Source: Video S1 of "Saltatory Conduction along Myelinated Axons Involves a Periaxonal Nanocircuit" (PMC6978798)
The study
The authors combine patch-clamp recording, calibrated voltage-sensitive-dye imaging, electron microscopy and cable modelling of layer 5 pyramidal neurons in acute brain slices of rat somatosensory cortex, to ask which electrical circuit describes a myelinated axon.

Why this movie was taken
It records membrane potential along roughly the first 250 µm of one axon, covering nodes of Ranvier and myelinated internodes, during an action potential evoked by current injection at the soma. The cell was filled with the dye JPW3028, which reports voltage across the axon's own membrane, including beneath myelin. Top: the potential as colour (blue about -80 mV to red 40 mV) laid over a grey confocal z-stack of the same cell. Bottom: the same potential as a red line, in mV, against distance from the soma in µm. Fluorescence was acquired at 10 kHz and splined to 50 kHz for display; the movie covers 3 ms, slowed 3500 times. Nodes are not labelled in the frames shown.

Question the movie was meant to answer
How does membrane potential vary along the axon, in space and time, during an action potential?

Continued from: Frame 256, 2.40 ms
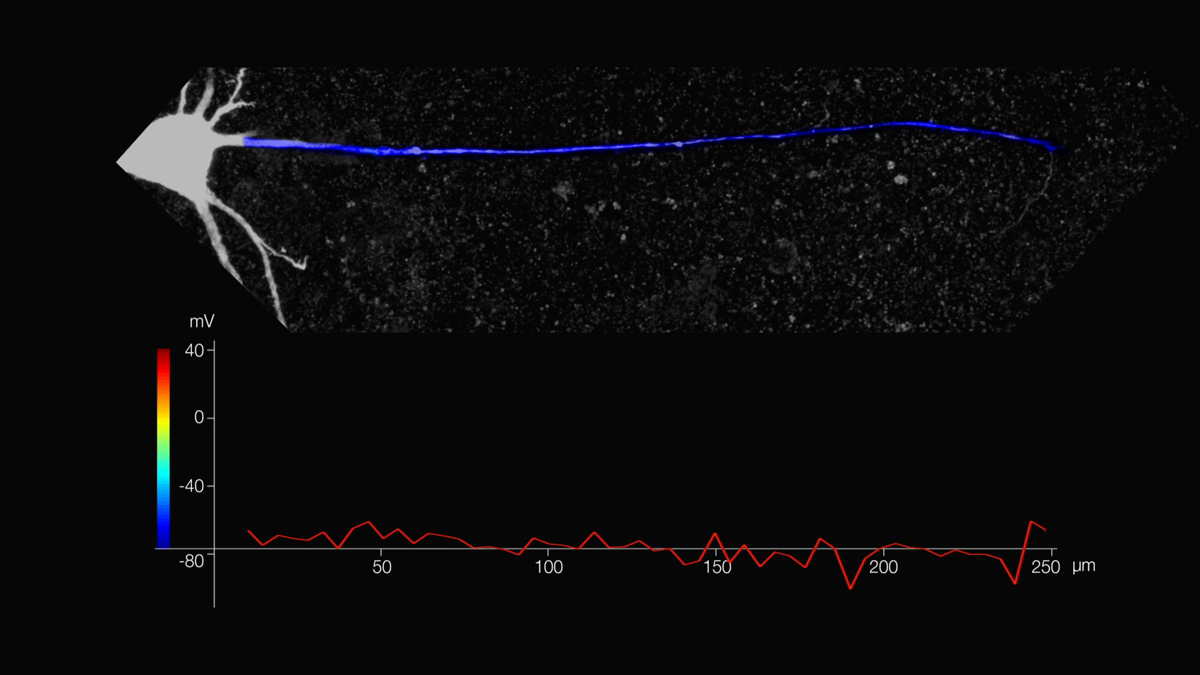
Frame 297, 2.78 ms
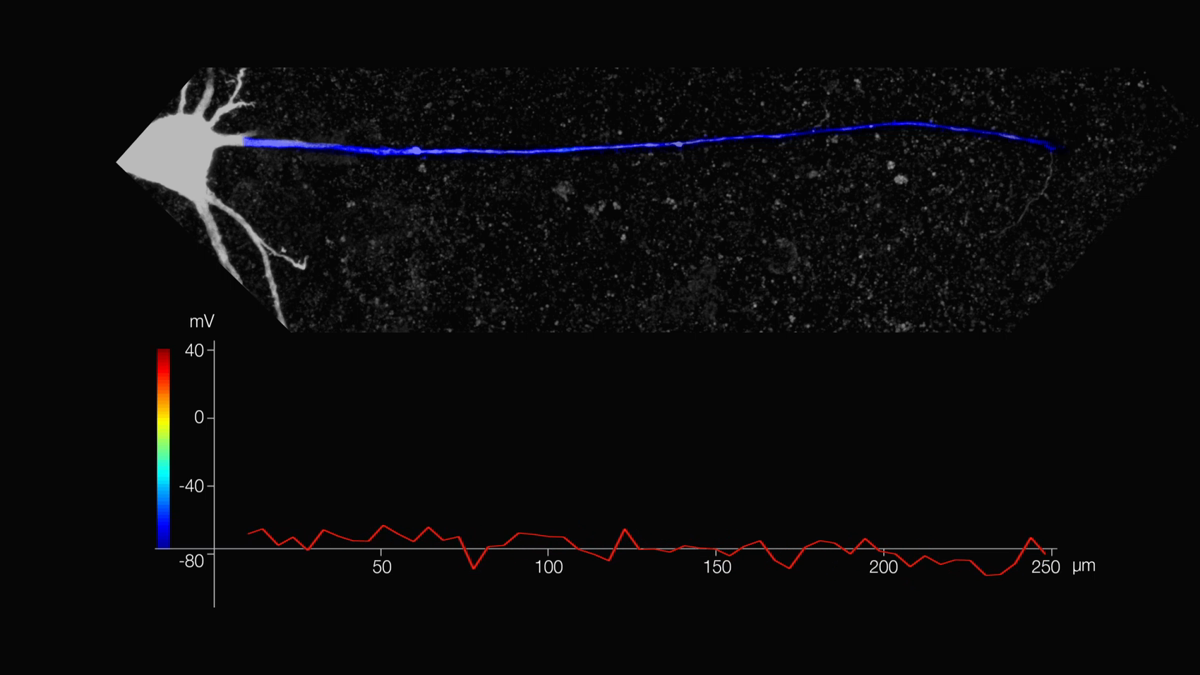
The axon has fired once and now stays quiet, with its proximal stretch on a plateau. From 10 to about 70 µm most points remain near −63 to −75 mV, on average some 5 mV above rest, without declining further over almost 0.4 ms. That matches or lies just below the proximal level before the spike, so sustained current from the soma, either injected or stored on the dendrites, explains it more simply than a distinct afterdepolarisation. Earlier dye recordings from such axons used somatic current pulses of 3 ms [PMC5326753], long enough to outlast a spike. No second upstroke develops, and no internode still holds spike-related charge.

In the distal internode, membrane at about 205–240 µm again averages some 5–7 mV below its starting level from about 2.5 ms. A nodal K⁺ afterhyperpolarisation is an unlikely cause, because the probable third node near 245 µm is less negative, at about −70 to −80 mV. Slow baseline drift in this dim distal signal is likelier, though a small local hyperpolarisation cannot be excluded.

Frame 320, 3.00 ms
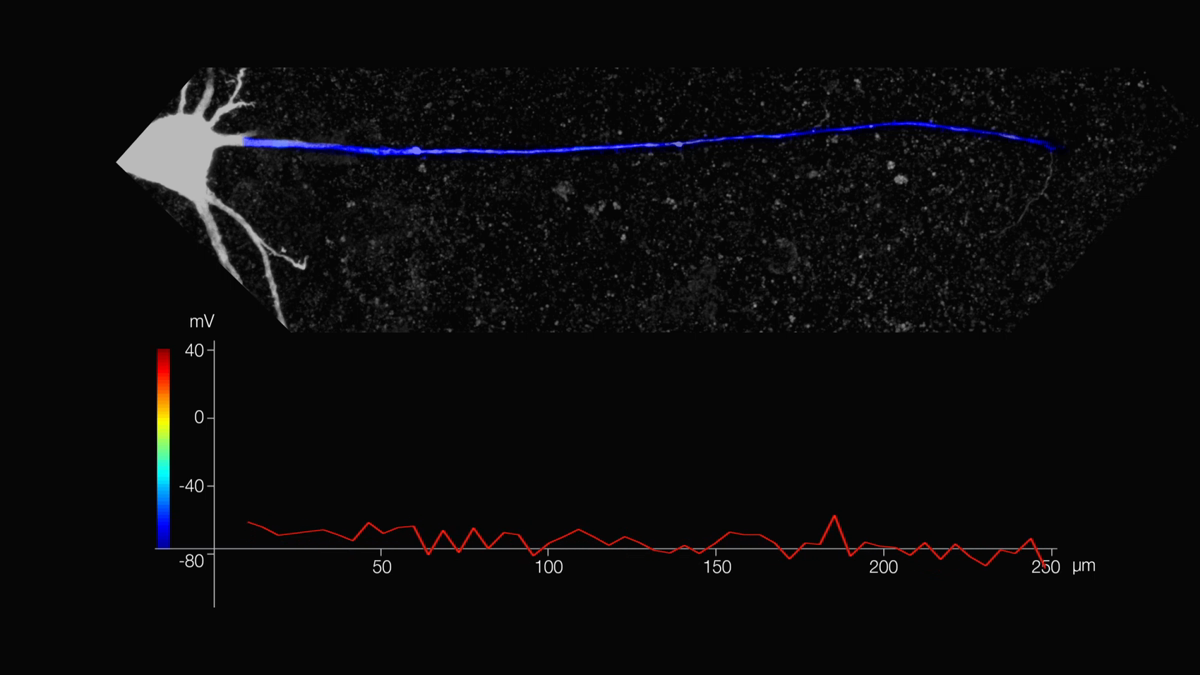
The axon ends the recording quiet after one spike, with its first 60 µm or so still slightly depolarised, mostly between −62 and −73 mV. Current from the soma and dendrites, or continuing injection, probably sustains this; the small rise at 10 µm is no larger than the flicker and starts no second upstroke. The low patch at 205-240 µm has moved most of the way back toward baseline, which favours noise or drift over lasting hyperpolarisation. The lone peak near 185 µm, at about −58 mV, is unshared by its neighbours and probably noise too.

Over the whole movie, the spike started in the distal initial segment, spread back toward the soma and regenerated at probable nodes ahead. Longer internodes charged later, peaked lower and discharged after those nodes. That pattern fits a conducting, resistive periaxonal space beneath the myelin, although voltage alone cannot exclude a contribution from low internodal K⁺ conductance.

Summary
A layer 5 axon fires at its initial segment, and its nodes renew the spike. From rest near −75 mV, the distal initial segment depolarised by about 0.77 ms and reached +20 mV at 0.93 ms, probably through Na⁺ entry. The spike spread back toward the soma and appeared ahead at separate sites near 130, 175 and 245 µm. These are probably nodes, and the third crossed 0 mV by 1.01 ms.

The internodes lagged, the longer ones most. Their axolemma reached half of its rise about 0.1 ms after the preceding node, was still charging at 1.18 ms as the first two nodes repolarised, was more depolarised than neighbouring nodes at 1.23 ms, and had mostly discharged by 1.55 ms. A conducting, resistive periaxonal space would explain this: it initially shares the core's voltage change, then lets the internodal axolemma charge and discharge slowly.

Membrane near the soma repolarised last, leaving a shallow proximal depolarisation at 3.00 ms, probably sustained by somatic current.

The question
The movie answers the descriptive question clearly, for one axon. Axolemmal potential does not travel as a smooth wave: at 0.93 ms, probable nodes reach about −3 and −13 mV while much of the internodes stays near −55 mV or below. At 1.23 ms the difference partly reverses, and by 1.55 ms the myelinated axon is nearly at rest. Longer internodes are therefore delayed and peak lower.

It answers the circuit question only partly. The pattern fits a second conducting path beneath myelin, but separating periaxonal resistance from internodal K⁺ conductance needs the electron microscopy and modelling. Unlabelled nodes, noise excursions of 10 mV or more and 0.1 ms sampling limit finer timing.

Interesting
1. The short internode (130–175 µm) charged some 0.06 ms after its nodes but fell to half within about 0.06 ms of them, whereas the two longer internodes fell 0.12–0.2 ms after the node that fired before or beside them, and the distal one held charge until about 1.5 ms. Discharge time may depend on internode length. Confidence is moderate, since only one short internode was recorded. Imaging many internodes of measured length, with nodes identified by βIV-spectrin staining, would test it.

2. Probable nodes had spikes about 0.3 ms wide at half-height, against about 0.55 ms at 10 µm. Nodal K⁺ channels, either voltage-gated or the K2P leak channels credited with nodal repolarisation in mammals [PMC12259577], small local capacitance and current loss into internodes could shorten them. The difference is fairly secure, its cause is not. Blocking Kv7, Kv1, Kv3 or K2P channels locally at one node while imaging could separate these causes.

3. Depolarised peaks at 0.93 ms spanned 15–20 µm, far more than a typical node. Paranodal axolemma may charge early, or scattered light may broaden the peaks. Confidence is low. Measuring the microscope's point spread in tissue and comparing axons with disrupted paranodal junctions, such as Caspr mutants, would help.

